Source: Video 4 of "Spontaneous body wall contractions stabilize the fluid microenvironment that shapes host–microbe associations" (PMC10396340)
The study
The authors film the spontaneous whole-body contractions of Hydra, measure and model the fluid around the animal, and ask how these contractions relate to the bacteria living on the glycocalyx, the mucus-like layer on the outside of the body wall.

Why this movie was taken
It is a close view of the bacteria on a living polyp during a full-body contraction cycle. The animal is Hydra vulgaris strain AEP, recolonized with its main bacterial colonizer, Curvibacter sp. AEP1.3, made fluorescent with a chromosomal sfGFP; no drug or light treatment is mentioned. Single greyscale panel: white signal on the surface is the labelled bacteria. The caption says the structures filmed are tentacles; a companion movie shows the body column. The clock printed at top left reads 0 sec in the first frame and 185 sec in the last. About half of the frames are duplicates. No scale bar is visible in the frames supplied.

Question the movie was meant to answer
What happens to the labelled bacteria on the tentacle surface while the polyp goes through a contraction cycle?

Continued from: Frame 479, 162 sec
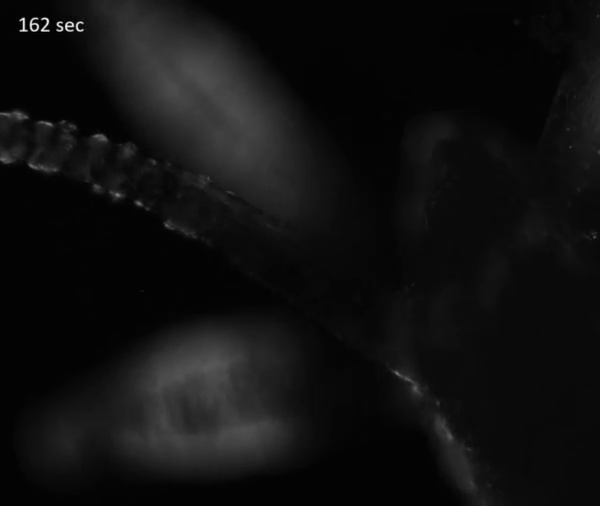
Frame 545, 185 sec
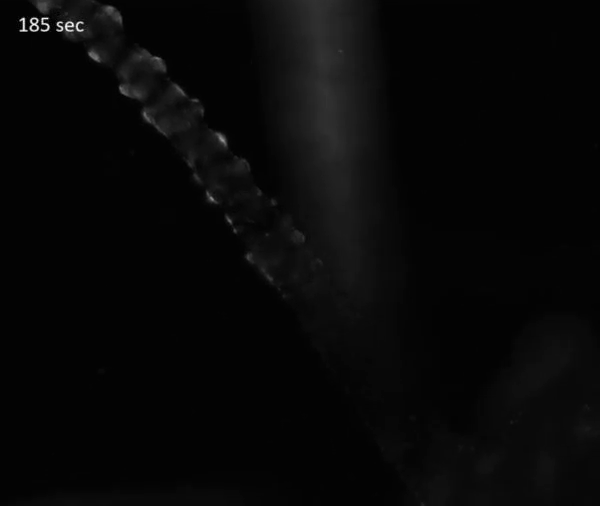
The polyp's crown settles near its relaxed state. The sharp tentacle stays slender and gains at most about 10% in length from clump to base, a plateau consistent with lengthwise fibres staying relaxed. It swings about 25 degrees as the crown drifts steadily away, taking the body flank out of view by 181 seconds; column extension or a shift of the polyp could explain this. At 166 seconds, a stout neighbour bends across the dome, its surface creased crosswise. By 170 a similar, blurred tentacle points away again, probably the same one, so tentacles bend and relax independently.

Curvibacter edges rounded, well-separated bulges, returning to the knobbly pattern of the start. Rings and specks at 177 to 181 seconds become side-on caps by 185 as focus shifts. Lengthwise lines reappear at 170 to 173 seconds, confirming that their earlier fading was lost focus. No shed cloud appears. Over the cycle, much of the visible community probably stays attached, folding and spreading with the epithelium, although single-cell losses cannot be excluded.

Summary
A Hydra tentacle is a fluid-filled tube. In Hydra generally, lengthwise fibres in the outer epithelial cells shorten it, while circular fibres in the inner cells and gut-fluid pressure help lengthen it. Curvibacter lives on the glycocalyx covering the outer cells. At 0 seconds the tentacles are slender and knobbly, with bacteria capping bulges that are probably battery cells. From about 16 seconds they draw in, and by 38 to 53 seconds they are stout and finely scalloped while the whole crown jolts every 2.5 to 4 seconds, probably a contraction burst. One tentacle then lengthens until at least 67 seconds, and shortens again from 78 to 89 beside a slender neighbour, probably a local contraction. A second whole-crown contraction starts at about 97 seconds. After re-aiming shows the head and folded upper body, one formerly slender tentacle flicks about every 3 seconds from 107 to 126, losing roughly 6 to 8% of its length each time and regaining much of it in between. From 126 seconds it lengthens, thins and regains separate bulges, even as neighbours contract abruptly at 145 to 150, and it settles by 185. Bacteria gather in creases during contraction and spread apart as the surface unfolds.

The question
The movie answers it partly. Much of the visible Curvibacter community stays on the tentacle and moves with the epithelium: caps (0 seconds) give way to scalloped rims and cross-lines (37 to 68 seconds), and caps return by 185. The best evidence is one tentacle whose bacterial boundary and clump persist through six quick flicks and early extension (107 to 131 seconds). No shed cloud appears. However, the view is re-aimed and focus shifts, so the start and end probably show different stretches, and brightness cannot measure loss. Single cells could leave unseen, and the few specks in the water are unidentified. The movie neither counts bacteria nor tests slow loss over many cycles.

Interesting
1. Colonization is uneven. Signal drops sharply at one tentacle's shoulder (106 to 131 seconds), and the tentacle base and dome look sparse (104, 139 seconds). Earlier work found Curvibacter densest in the tentacle region and lying in lines that follow the epithelial cells (PMC5861309). Local glycocalyx, cell type or colonization history could set this. I am fairly sure of the shoulder boundary, less so of the base, where focus also matters. Confocal stacks with glycocalyx and cell markers, repeated over days, would test it.

2. Contraction repeatedly closes bacteria into creases (39, 104, 107 seconds), and relaxation opens them into a mesh (134 to 154 seconds). In the second burst each pulse also works these creases, closing them slightly and letting them partly reopen. Creases could shelter bacteria from flow or limit nutrient exchange, and the pulses could pump water through them. The folding is likely, its effect a guess. Tracking single bacteria together with a dye or oxygen sensor, with and without contractions, would test it.

3. Two kinds of contraction appear. Rhythmic jolts move the whole crown (38 to 53 and 107 to 126 seconds), while single tentacles shorten beside extended neighbours (78 to 89 and 145 to 150 seconds). Tentacle pulses distinct from whole-body bursts are known in Hydra (PMC8324302). I am fairly sure of the rhythm, moderately sure of the local shortening, since tilt can mimic it. Calcium imaging of nerves and epithelium in three dimensions would test it.

